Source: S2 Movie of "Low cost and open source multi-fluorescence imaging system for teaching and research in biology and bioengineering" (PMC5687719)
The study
The authors build a low-cost imager (470 nm LEDs, acrylic filters, Raspberry Pi colour camera) with matching genetic parts and software, and try it on several assays of fluorescent E. coli on plates.

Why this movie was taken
It is a test assay for artificial cell-cell communication. E. coli Top10 are spotted in a "star" layout in small square wells, outlined by hydrophobic ink on a permeable membrane lying on LB agar. The ink keeps cells in their wells; small molecules can diffuse through the agar. Sender cells make homoserine lactones (C6 via LuxI, C12 via LasI) and carry mBeRFP (red). Receiver cells carry a reporter switched on by the lactone: sfGFP for C6 (pLux), CyOFP1 for C12 (pLas). The caption names both signals but not which strains fill which wells; red wells at the centre are probably senders and green wells in the arms probably sfGFP receivers. Single view of one plate. Printed clock 5.9 to 49.2 h; its zero is not stated. No scale bar.

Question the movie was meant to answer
How does fluorescence in each well change over time, and does it depend on a well's position in the layout?

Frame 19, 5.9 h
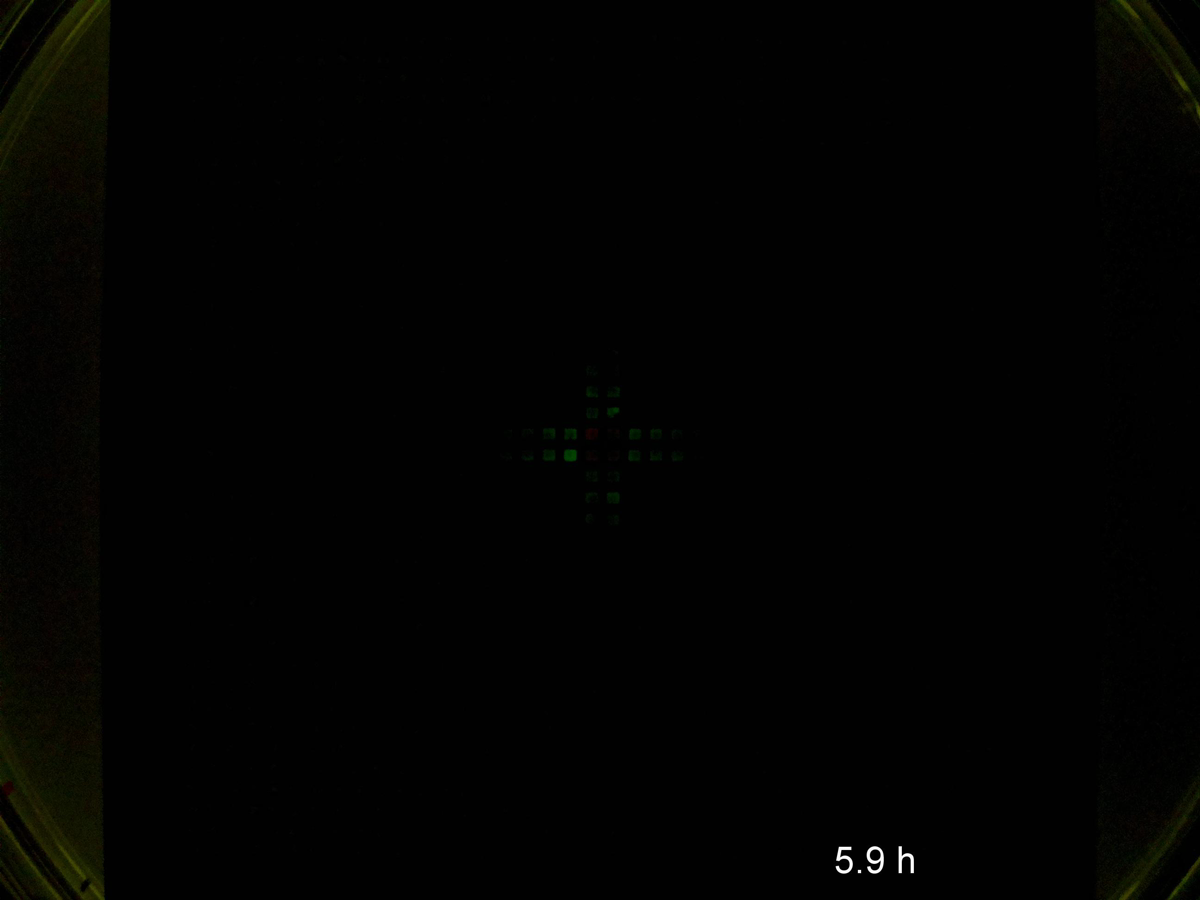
Two kinds of engineered E. coli communicate here through a shared agar bed. Sender cells, which probably fill the four central wells, carry mBeRFP and make a homoserine lactone. This small molecule crosses membranes and can diffuse through the agar, while the ink keeps the cells in place. Receivers, probably filling the four arms, should switch on their reporter once enough lactone reaches them: in such circuits, LuxR bound to C6 activates pLux, here driving sfGFP. The layout asks whether distance from the senders sets when and how strongly each well responds.

By 5.9 h both populations express their reporters, but very weakly. The plate is dark for about the first 2.5 h of the clock; then innermost receivers become detectable one by one, between about 2.6 and 5.6 h, and wells farther out follow. mBeRFP appears at about 3.3 h in one sender well and not until 5.0 to 5.6 h in the others, so that well is now well ahead. In the two side arms, sfGFP is strongest next to the centre and fades to barely detectable at the tips, as expected if lactone is spreading outward from the senders. The other two arms fit less neatly: in one, the second pair of wells outshines the pair touching the centre. Differences in the number of cells spotted or in growth probably contribute, because well brightness reflects biomass as well as induction per cell. Leaky pLux expression is not yet excluded.

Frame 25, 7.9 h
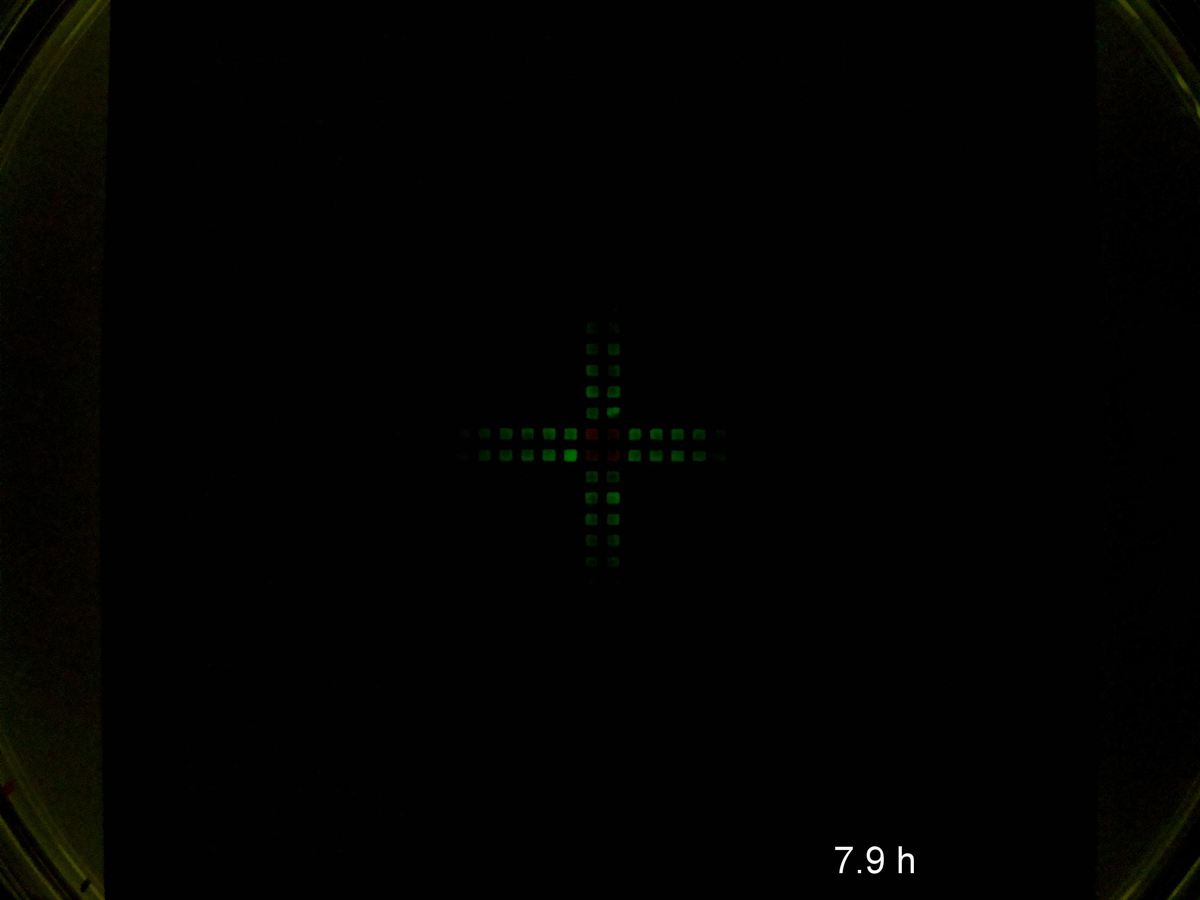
The receivers are switching on in sequence outward along all four arms, as expected if lactone from the central senders is spreading through the agar. In two hours the limit of detectable sfGFP has moved out by about two wells in each arm, roughly one well per hour, while wells nearer the centre kept brightening. The earlier "tips" were therefore the edge of detectable response, not the arm ends.

This order argues against leaky pLux as the main cause, since uninduced cells growing alike should brighten together. The moving edge is not the lactone front itself: each well must also accumulate enough LuxR–C6 to drive pLux, then make and fold enough sfGFP to detect.

All four sender wells now show mBeRFP more clearly, so those cells are probably still growing and making more lactone. In one arm the innermost pair still lags the second, which fits local differences in cell number rather than distance.

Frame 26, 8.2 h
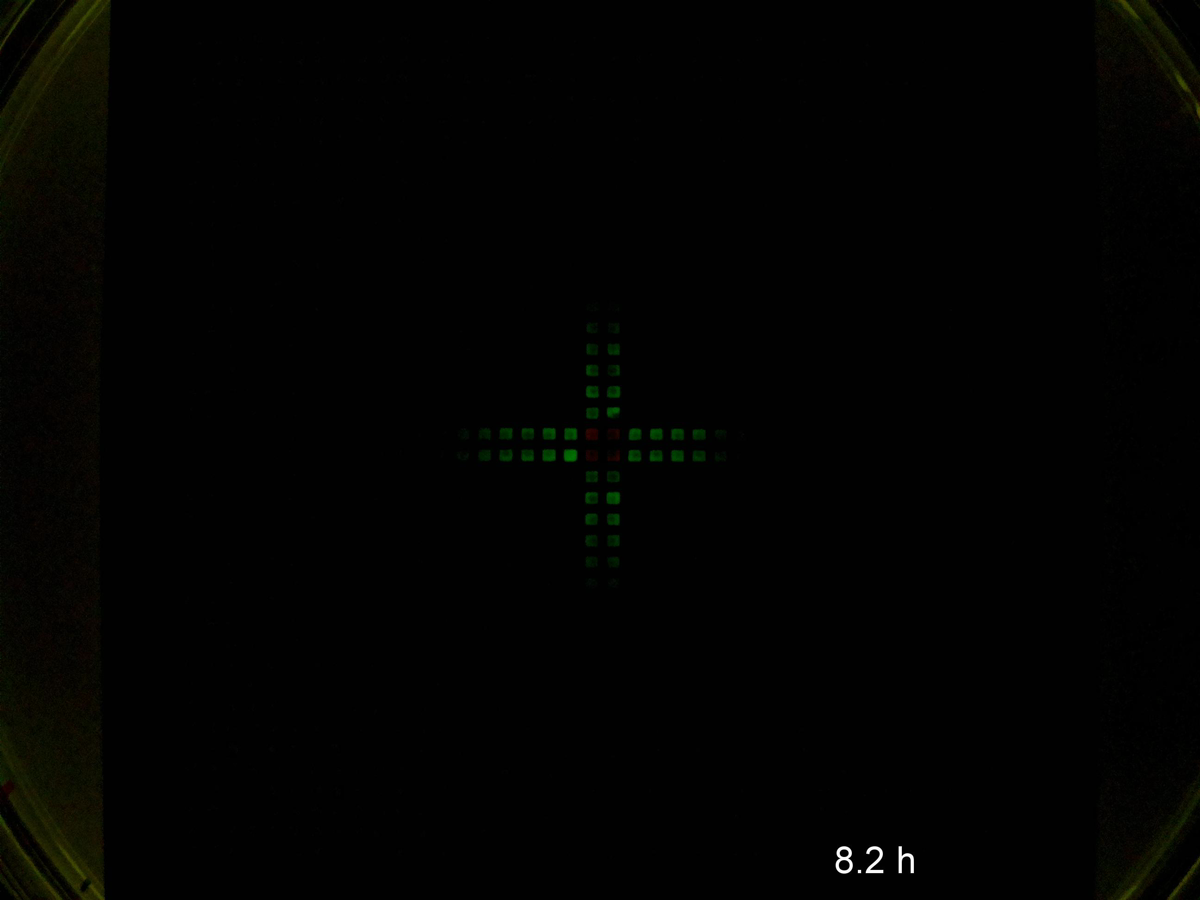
The outermost receivers are moving from barely detectable to clear expression, which continues the outward wave of pLux induction. In 0.3 h, the faint sfGFP at the edge of response strengthens in all four arms and the adjacent inner wells brighten slightly. The edge gains less than a full well, in line with the earlier pace of about one per hour. Lactone is probably still building up at these distances while sfGFP made earlier accumulates.

The response is not symmetric: one side arm lags the opposite arm by about a well. The brightest sender well adjoins the arm that is ahead, so unequal lactone supply could contribute, but so could unequal receiver growth.

One innermost receiver well expresses sfGFP strongly in only part of its area. Lactone should vary little across so small a well, so this patchiness supports uneven cell deposition or growth as a cause of weak inner wells. mBeRFP in the senders changes little.

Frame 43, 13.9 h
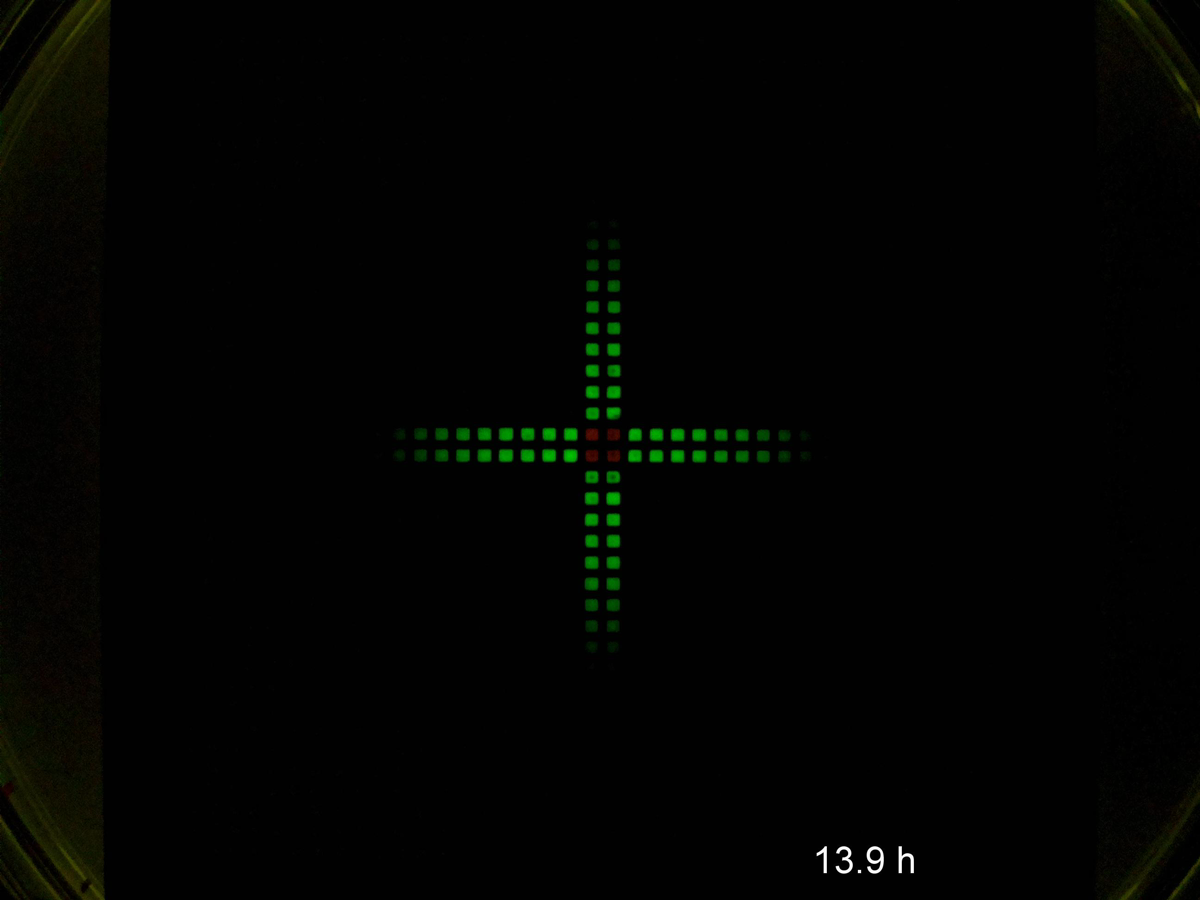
The receivers keep switching on outward, but the pace has slowed. Detectable sfGFP gains about three and a half to four and a half wells per arm in 5.7 h, near 0.7 per hour, against about one per hour earlier. Slowing is expected of diffusion, as lactone takes disproportionately longer to reach each further well and thins as it spreads. Distant cells running short of nutrients and expressing less sfGFP could add to it.

Behind the edge, receivers keep accumulating sfGFP, and the inner four or five pairs have become far more alike. The inner five or six pairs gained sfGFP at nearly the same rate despite their different distances. Lactone there is probably near saturating for LuxR, with growth and protein synthesis setting the pace; none of these wells has reached the top of the camera's range.

The two side arms now reach equally far. The patchy innermost well is filling in but is still uneven, and the weak innermost pair has risen from little more than half to nearly four-fifths of its outer neighbours, supporting uneven cell deposition or growth as the cause. mBeRFP rises in all four sender wells and evens out, the leader falling from about twice to about 1.3 times the others, consistent with late-starting senders catching up.

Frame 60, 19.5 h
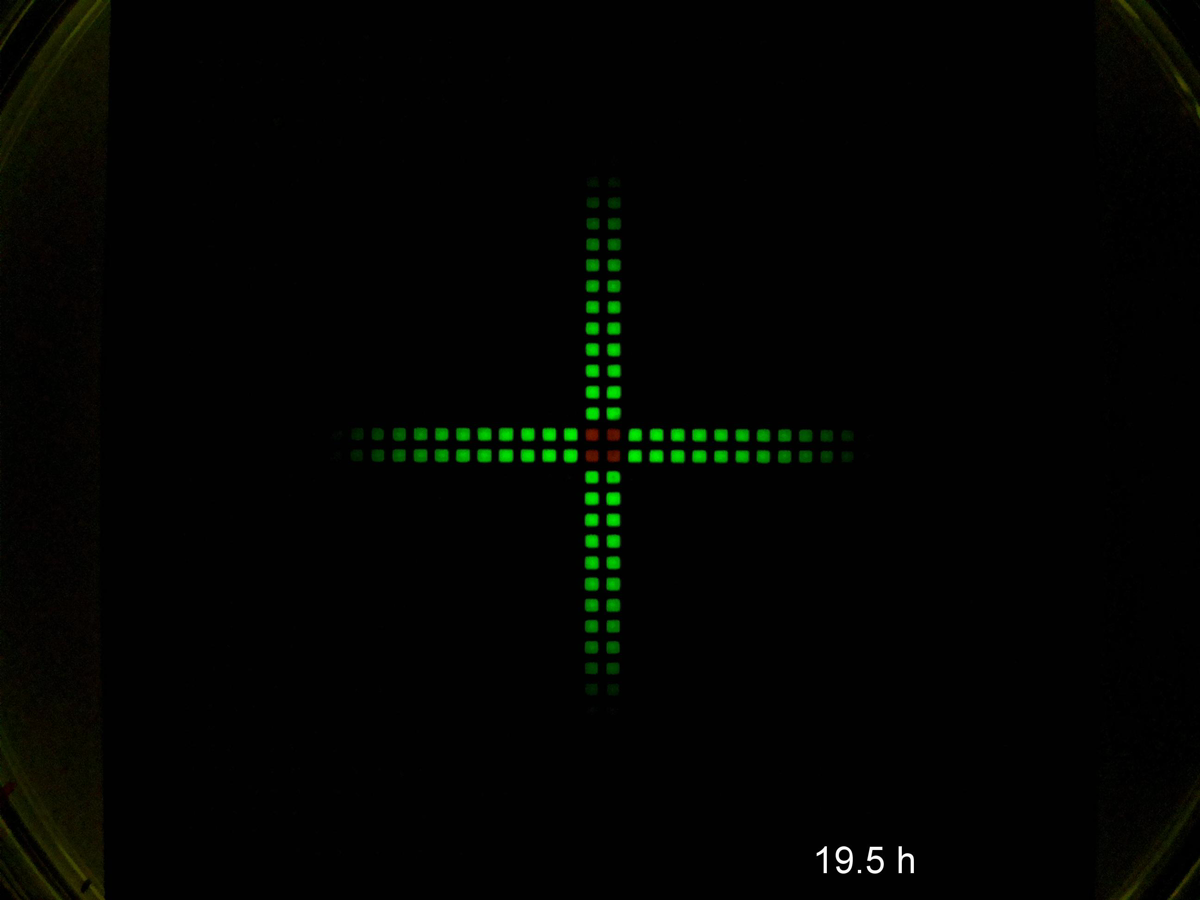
The receivers are still switching on outward, but the wave keeps slowing. The edge of detectable sfGFP gains about two to two and a half wells in each arm over 5.6 h, near 0.4 per hour, a little over half the previous rate. All four arms slow together, which fits lactone diffusing from a shared centre better than a fault in one arm. Lower activity in ageing, nutrient-limited receivers would slow the edge too, and stable sfGFP could creep above detection even where lactone has stopped rising.

The inner receivers also brighten further and remain alike while still within the camera's range. pLux there is probably near full induction, with sfGFP accumulating through continued synthesis, growth or both. Farther out, sfGFP still falls off with distance, but receivers in pairs 5 to 9 now gain it as fast as the innermost ones, so induction is becoming strong there too.

The patchy innermost well becomes nearly even during this interval, as expected if sparse areas fill in. mBeRFP rises by more than two-fifths, so the senders are still making or maturing protein, although this does not measure lactone output.

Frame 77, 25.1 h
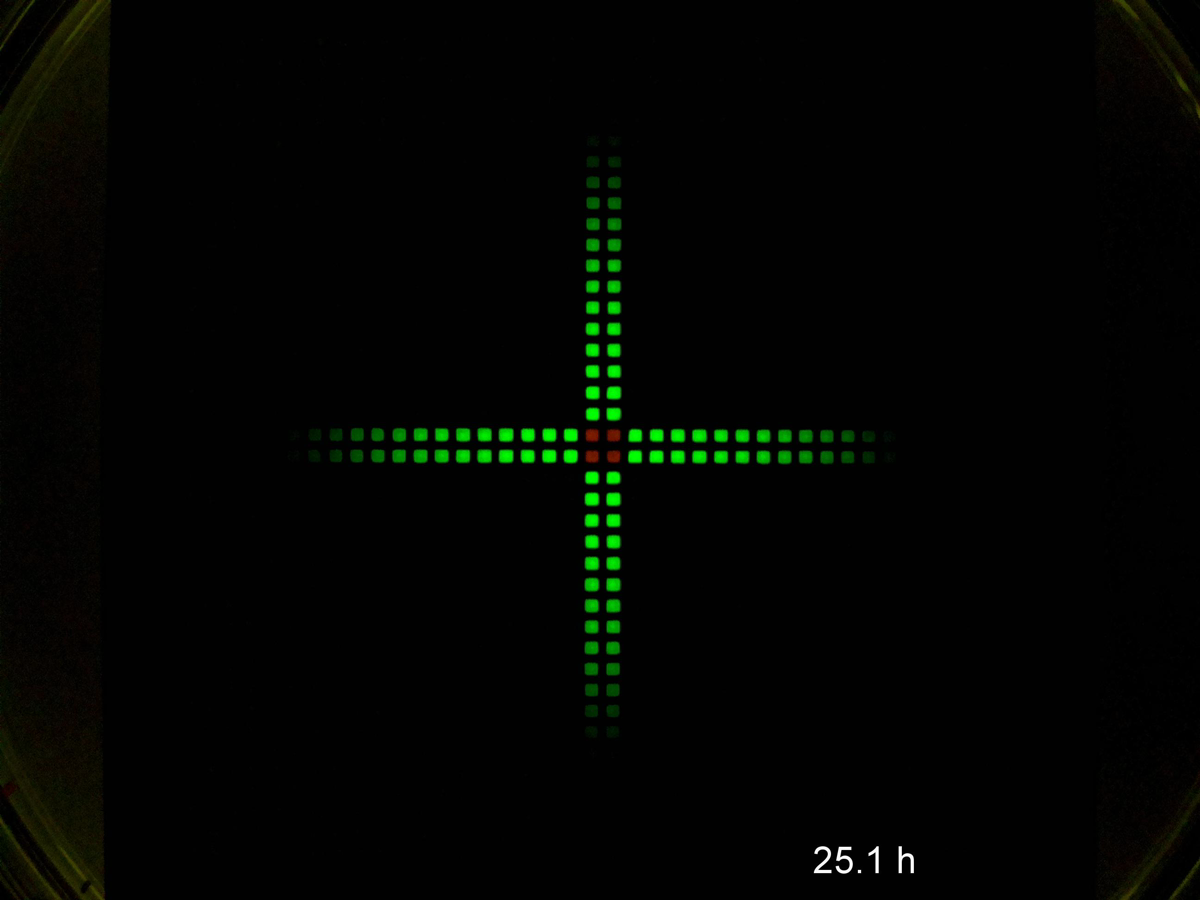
The lactone response is still spreading, and slows only a little: detectable sfGFP moves out by a little under two wells over 5.6 h, near 0.3 per hour against 0.4 before. Simple diffusion can explain this. A reach that grows with the square root of time slows sharply at first and only slightly later, so an edge near the twelfth well at 19.5 h would be expected about one and a half wells farther by now. Late accumulation of stable sfGFP could help hold the pace. Receivers at the edge are clearly still able to make the reporter.

Mid-arm receivers brighten steadily, so the zone of strong expression lengthens as cells there catch up with the inner wells. They nevertheless gain sfGFP more slowly than in the previous interval, at a little over half that rate in pairs 5 to 7. The innermost one or two pairs are now reaching the top of the camera's range, so part of their levelling is not biological.

One side arm now falls behind its opposite again, by about half a well, although the two had drawn level at 13.9 and 19.5 h. The shortfall lies mainly in its outermost responding pairs, which points to local cells or supply there. Sender mBeRFP rises by nearly a quarter, more slowly than before, so those cells too are probably slowing; current lactone production remains unknown.

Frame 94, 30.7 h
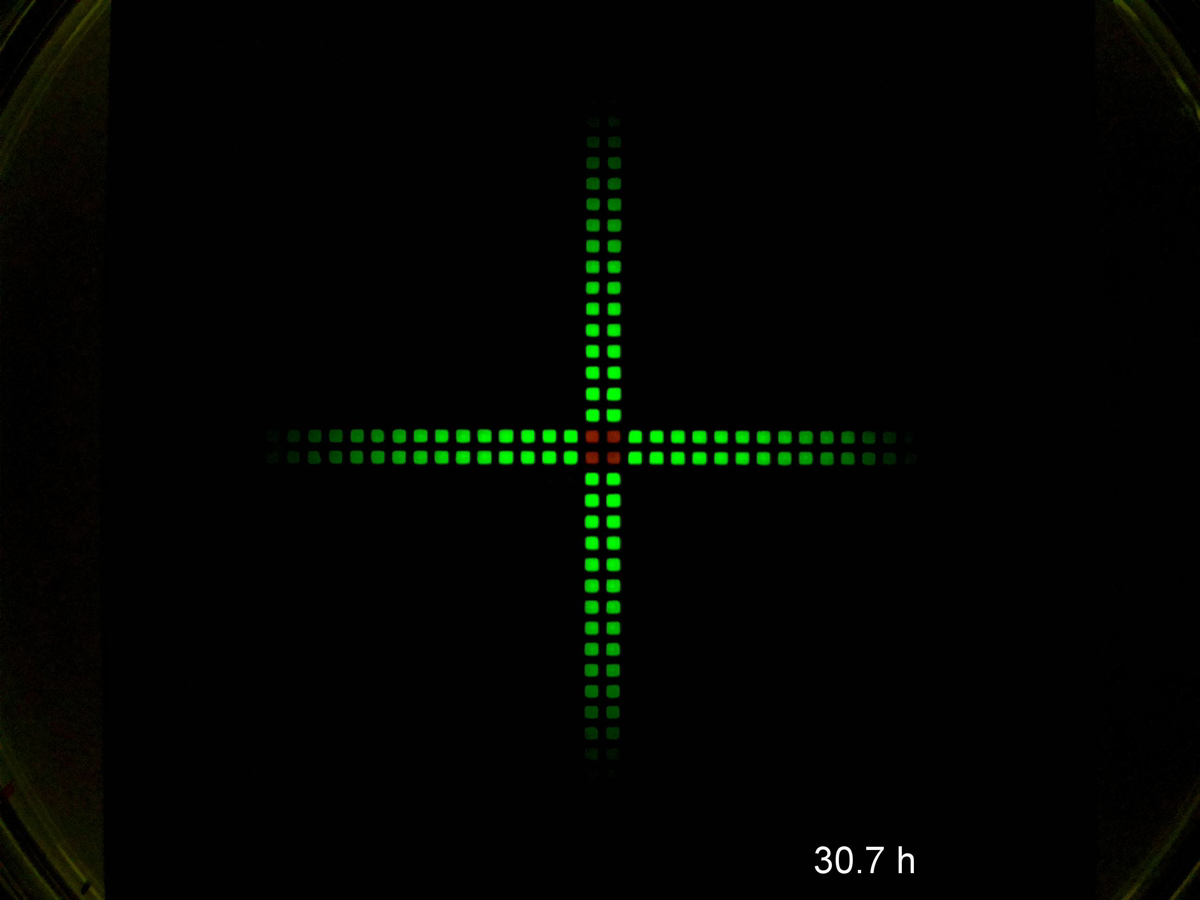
The receivers are still switching on outward, but more slowly again: detectable sfGFP gains only about one well per arm in 5.6 h, near 0.2 per hour.

Square-root spreading would predict roughly one and a half wells, if the clock starts near the onset of lactone release. The shortfall is modest, but it comes as receivers from pair 5 to pair 11 all gain sfGFP at only about half their previous rate, whatever their distance. A slowdown shared across distances suggests declining expression in ageing receivers. Loss of lactone could also hold the response back: in other cultures, homoserine lactones hydrolyse as aerobic growth in rich broth turns the medium alkaline [PMC3376562].

Just behind the edge, receivers brighten by about the difference between neighbouring wells, so the graded outer part of the response shifts outward nearly intact. These cells are still accumulating sfGFP. The innermost three pairs are largely at the top of the camera's range, so any further rise there is hidden. The lagging side arm is now about a well behind its opposite, and sender mBeRFP rises by less than a tenth.

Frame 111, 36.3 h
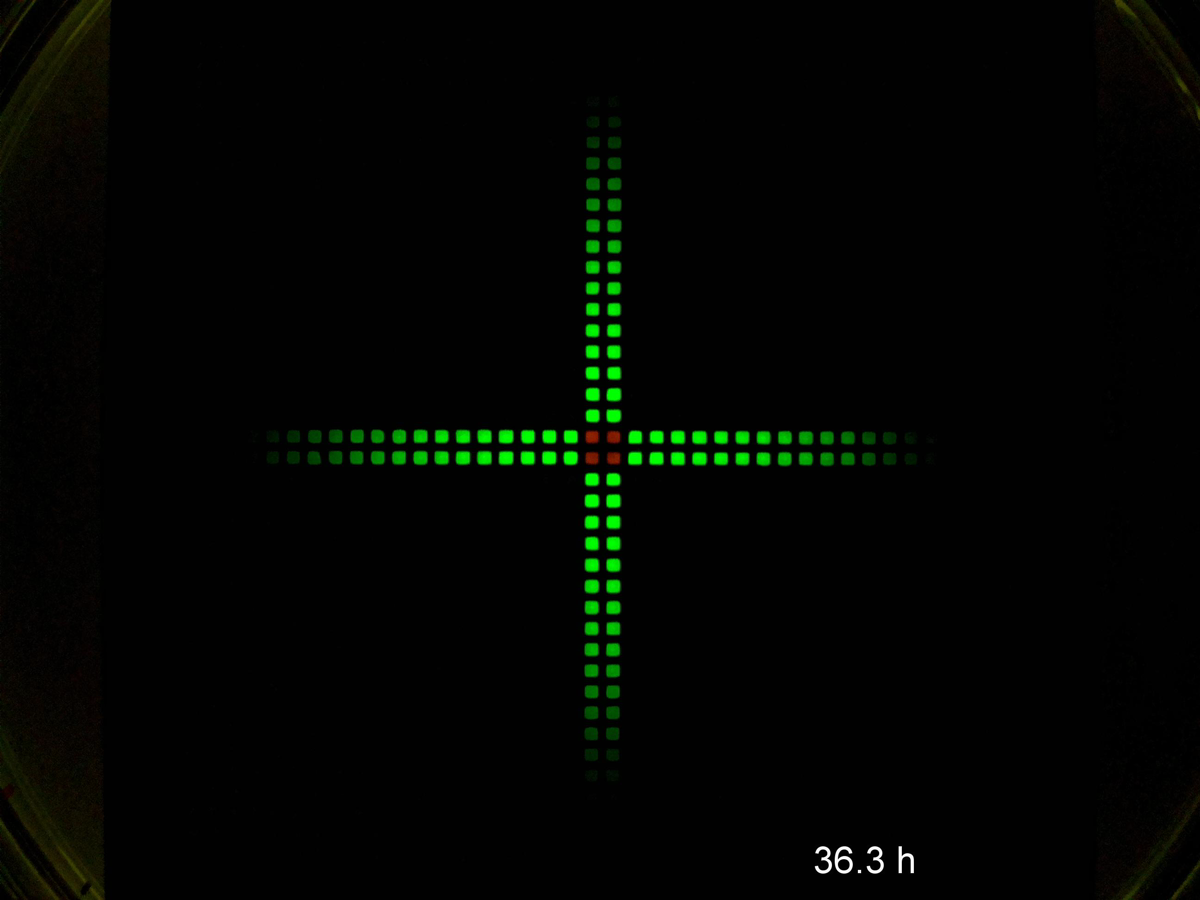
The receivers are still extending their response outward, but the pace drops again. Detectable sfGFP gains about two-thirds of a well per arm in 5.6 h, near 0.12 per hour. Square-root spreading would predict about 1.3 wells here, and over the last two intervals together the edge has gained under two wells where nearly three would be expected. Steady release into a thin sheet of agar should not stall in this way, so lactone supply, lactone stability or the receivers' ability to respond has probably fallen.

sfGFP still builds up in the outermost wells, so some receivers there probably remain able to make it this late. From pair 5 to pair 13 the gain has again dropped to about half or less of the previous interval, in near and far wells alike. That shared decline, in wells still below the camera's limit, fits cells across the plate running out of capacity for new protein better than a signal that has merely not arrived, although falling lactone could contribute. Sender mBeRFP also edges up only slightly. The lagging side arm remains about a well short.

